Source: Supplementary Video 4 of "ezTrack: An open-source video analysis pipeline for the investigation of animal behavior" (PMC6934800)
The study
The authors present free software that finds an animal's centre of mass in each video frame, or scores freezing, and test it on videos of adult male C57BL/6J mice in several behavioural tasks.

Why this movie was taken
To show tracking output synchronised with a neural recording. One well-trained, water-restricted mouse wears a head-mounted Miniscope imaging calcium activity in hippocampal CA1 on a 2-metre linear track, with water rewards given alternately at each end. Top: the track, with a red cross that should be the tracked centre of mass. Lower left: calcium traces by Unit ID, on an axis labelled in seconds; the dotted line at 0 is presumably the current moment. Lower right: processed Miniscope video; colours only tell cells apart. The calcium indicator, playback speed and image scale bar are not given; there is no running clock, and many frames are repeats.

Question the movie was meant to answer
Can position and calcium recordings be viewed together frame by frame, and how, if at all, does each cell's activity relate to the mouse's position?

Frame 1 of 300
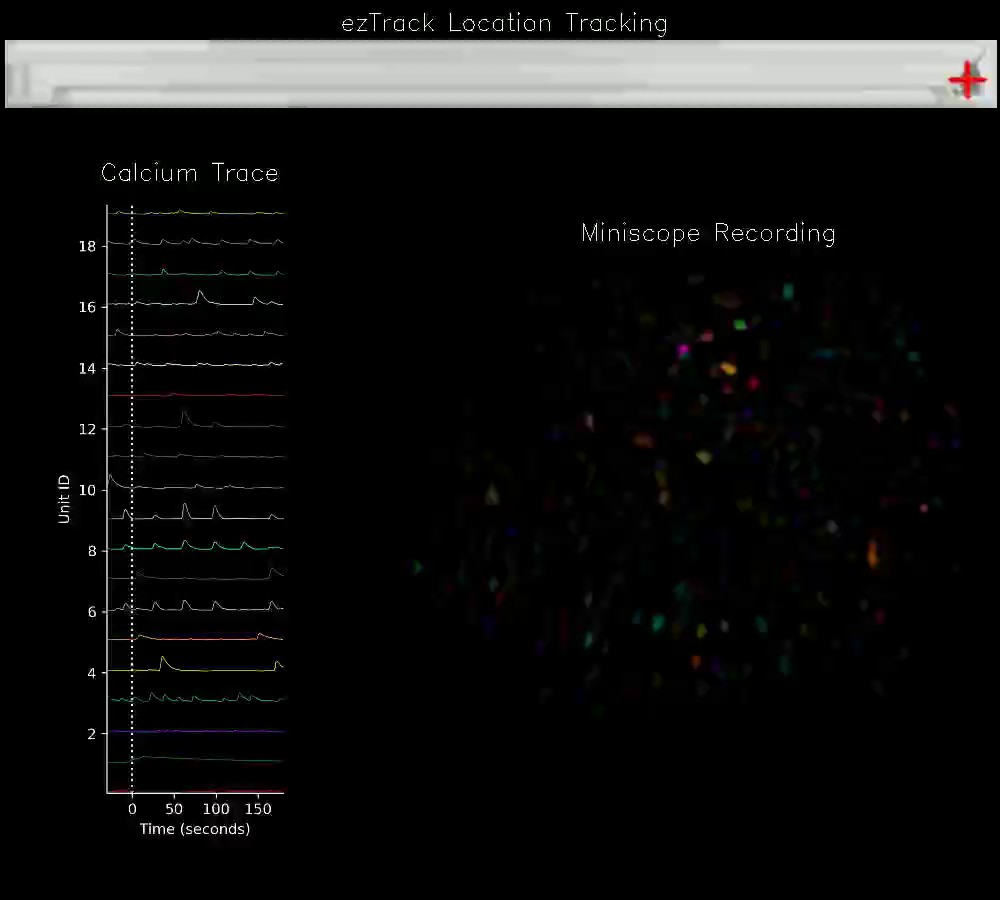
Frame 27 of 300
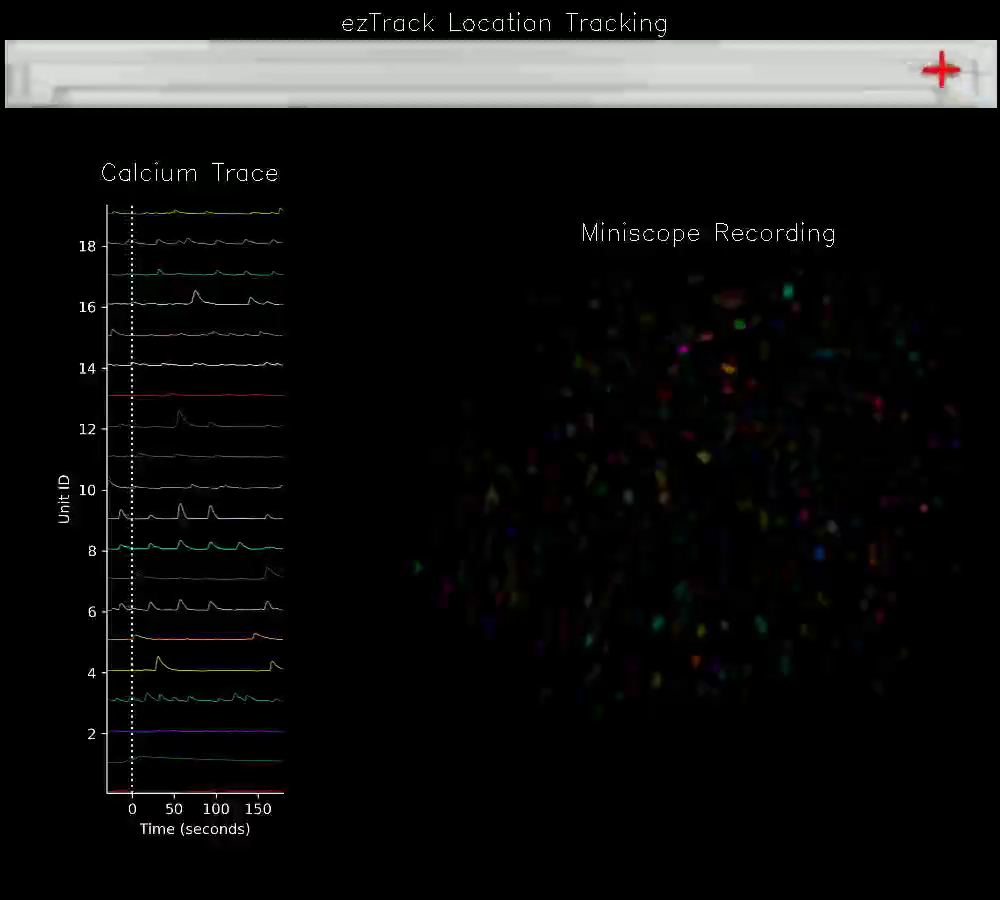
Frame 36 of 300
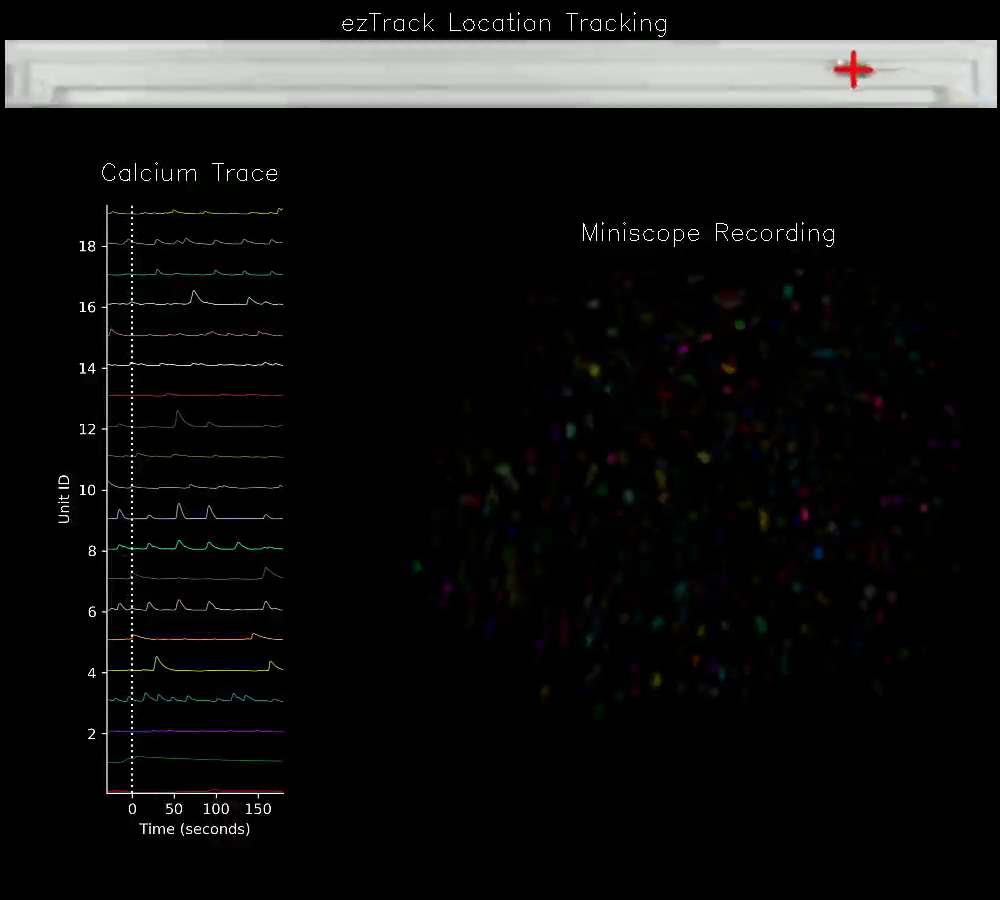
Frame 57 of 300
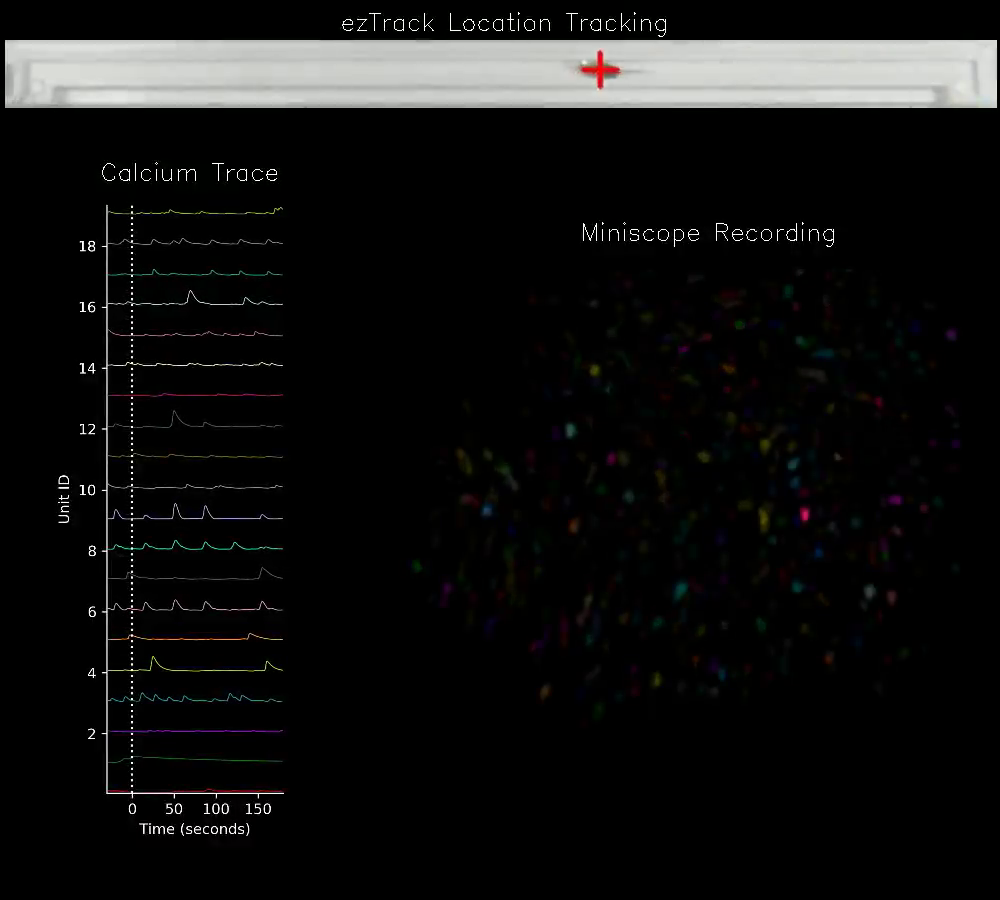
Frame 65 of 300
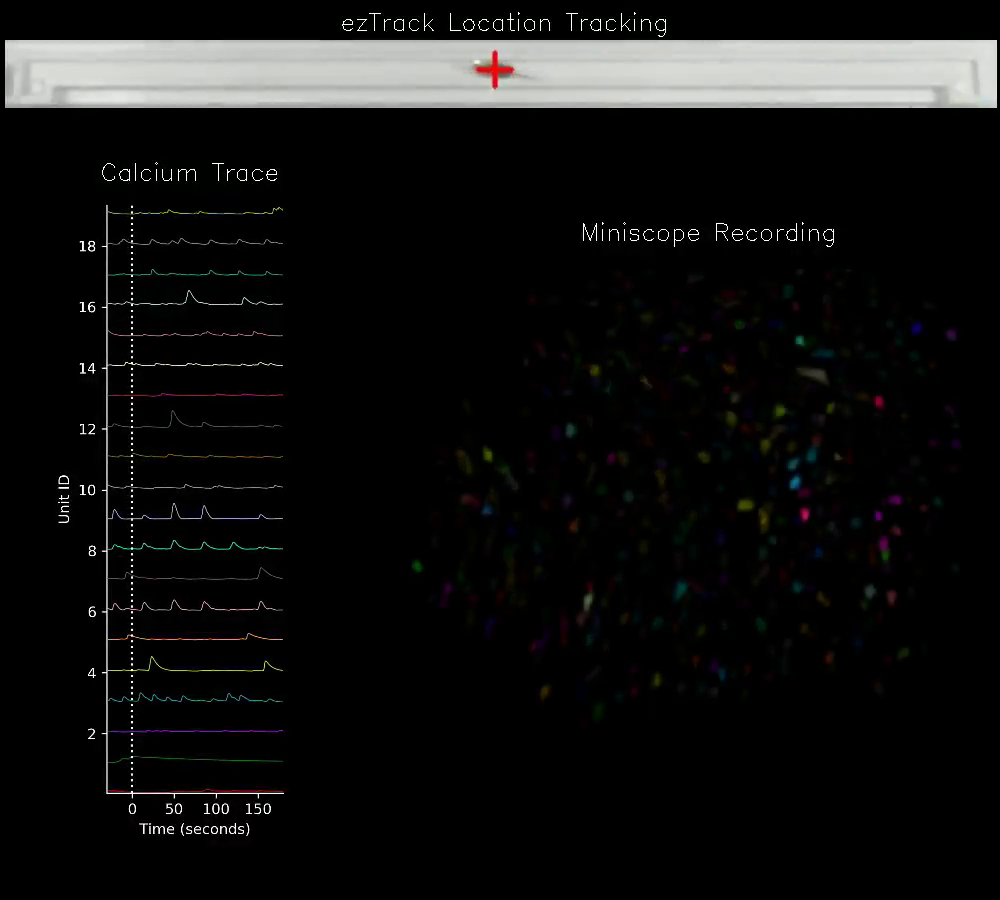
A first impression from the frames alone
A constant time offset may not be enough: the neural cycle and the lap cycle have different lengths. Seen: the neural repeat is about 172 frames. The mouse leaves one end near frame 27 and the other near 153, arrives near 106 and again near 235, and is still parked at 299. A one-way cycle is therefore about 127 frames and this round trip is at least about 272. Each run takes about 80 frames, so a 172-frame round trip at this pace would leave almost no time for stops. Established: CA1 linear-track fields are often direction-specific, so a whole-ensemble repeat is expected once per round trip. Inference: shifting one stream cannot change its period, so a difference in frame rate or downsampling (neural data advancing at least about 1.6 times too fast) fits better than a fixed delay. A fixed delay could still work if the code is direction-independent and repeats once per one-way trip with longer stops. If the mismatch is real, conclusions about place, reward or direction from this composite are unsafe.

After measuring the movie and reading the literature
Brain panels run faster than the mouse video
In one lap of one demonstration movie, the calcium traces and brain video appear to advance about 1.6 to 2.2 times faster than the mouse video above them, so the activity shown at a given moment probably does not belong to the position shown; the cause is untested but is most likely how the movie was assembled.

The decisive test, the two cameras' timestamps, cannot be run here. The evidence is one movie with one incomplete lap, read against a published position plot.

CA1 place cells on a linear track usually prefer one running direction, so the population pattern should return once per round trip. The first reader saw it return too soon. The mouse leaves the right end near frame 27, turns at the left, is back by about 235 and still waits at frame 300. A lap exceeds 265 frames, while the Miniscope panel repeats at 171. That repeat is weak: it shows for frames 1-21 and 101-121 but not clearly between. There is none at 126-128 frames, the spacing of the two one-way trips.

The trace panel scrolls 0.20 labelled seconds per frame and reveals about 250 labelled seconds. Five of its 20 units fire regularly, with 4 to 7 events each. All five fit the lap sequence of Fig. 3B best from lap 3, with scale 0.99-1.00. If that is right, the labelled axis is session time and the displayed lap is impossible at that clock: over 53 s, against 32-44 s in that part of the session. The position panel advances about 3.3 recorded frames per movie frame (8 laps fitted), the neural panels about 6. The ratio is about 1.8, with 1.6-2.2 allowed.

The evidence against deserves weight. If cells fired on every one-way trip and the axis were mislabelled twofold, the two rates would agree and a delay could suffice. Taken singly, the cell groups prefer round trips in only 66% and 80% of error-added trials, unit 17 fits one-way trips better, and unit 3 fires about twice per cycle. Two results count against that rival. It fits well only if cells fire in the middle of both end stops; at departure, arrival or on the run it fails by 2.2-4.7 s. And on one common clock the round-trip model leaves 0.72 s against 1.49 s, winning 10 of 12 error-added trials, with more phases to choose from. Mirroring the view does not help, since running speed alone gives 2.9-3.6.

So different rates are likely, not certain. Why is untested: downsampled calcium data, which Minian supports, or unequal frame skipping would do. An offset may be present too. Figs 2 and S1 suggest more than one track recording exists, so the clip's session is not established.

The paper does not mention the mismatch. Its analysis aligned frames by nearest neighbour, so the place fields of Fig. 3C are not shown to be affected. The modest lesson is not to read position coding from this movie.

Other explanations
Fixed delay, equal rates, ensemble repeating every one-way trip, trace axis mislabelled about twofold: about 0.09. FOR: half-lap fits give scale about 0.48, i.e. about 2.9 recorded frames per movie frame, equal to the position rate; unit 17 fits half-laps better (0.11 against 0.43 s) and single-unit residuals elsewhere are 0.62-1.09 s against 0.38-0.67 s; with error added, the full-lap fit wins only 66% (6/8/9) and 80% (18) of trials. Unit 3 fires about twice per cycle. AGAINST: good half-lap fits need firing near the middle of both end stops; at departure, arrival or on the run residuals are 2.2-4.7 s. Fitting both groups on one clock gives 0.72 s for round trips and 1.49 s for one-way trips; round trips win 10 of 12 error-added trials, though that model had more phases to choose from. Without a delay it also fails the missing 126-128-frame repeat; with a delay that test does not exclude it.
Fixed delay, equal rates, direction-specific code: about 0.02. A shift cannot turn a lap over 265 frames into a 171-frame repeat.
Position panel from another session or animal, slower: about 0.03. FOR: the paper does not name the clip's lap, its view is flipped relative to Fig. 3B, and Fig. 2I-J (93 trials) and Fig. S1 (20 trials) differ in trial number from Fig. 3B's roughly 46 runs, so more than one recording seems to exist. Still unsynchronised.
Clip mirrored left-right: does not rescue equal rates. Some right-stop half-widths allow about 6, and stop 9 fits slope 6.45, but with rms 91; runs alone stay 2.93-3.60 in 5 of 5.
Dropped or repeated frames: below 0.02; scroll and running are smooth.

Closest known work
PMC9205633 (Minian, same laboratory; passages opened), nearest: same 2-m track, 30 fps, 15 min, about 27,000 frames; aligns ezTrack and Miniscope by acquisition timestamps, separates running directions, supports temporal downsampling. Does not discuss this movie. Left as new: only that this one movie's panels appear to run at different rates.
PMC12219470 (dual-channel miniscope; passages opened): maps left and right runs separately because CA1 cells are directional. No rate mismatch in passages read.
PMC6934800 (source; opened).
No erratum for this paper turned up; a search on synchronisation error found nothing on this movie.

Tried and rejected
Correlating unit traces with Miniscope pixels at several time scalings: uninformative, good matches at several scalings, often above 0.9. Forward against reversed replay: forward +0.03, best anti-diagonal -0.04, too small a gap to weigh. Naming the session lap shown: several laps fit with rms 3-11 frames. Start offset: depends on firing phase, left open. Exact 2x: range does not allow it. Trace shift from frame 20 to 30 and 200 returned zero, a spurious fit to the static dotted line and baselines; window measurements used instead.

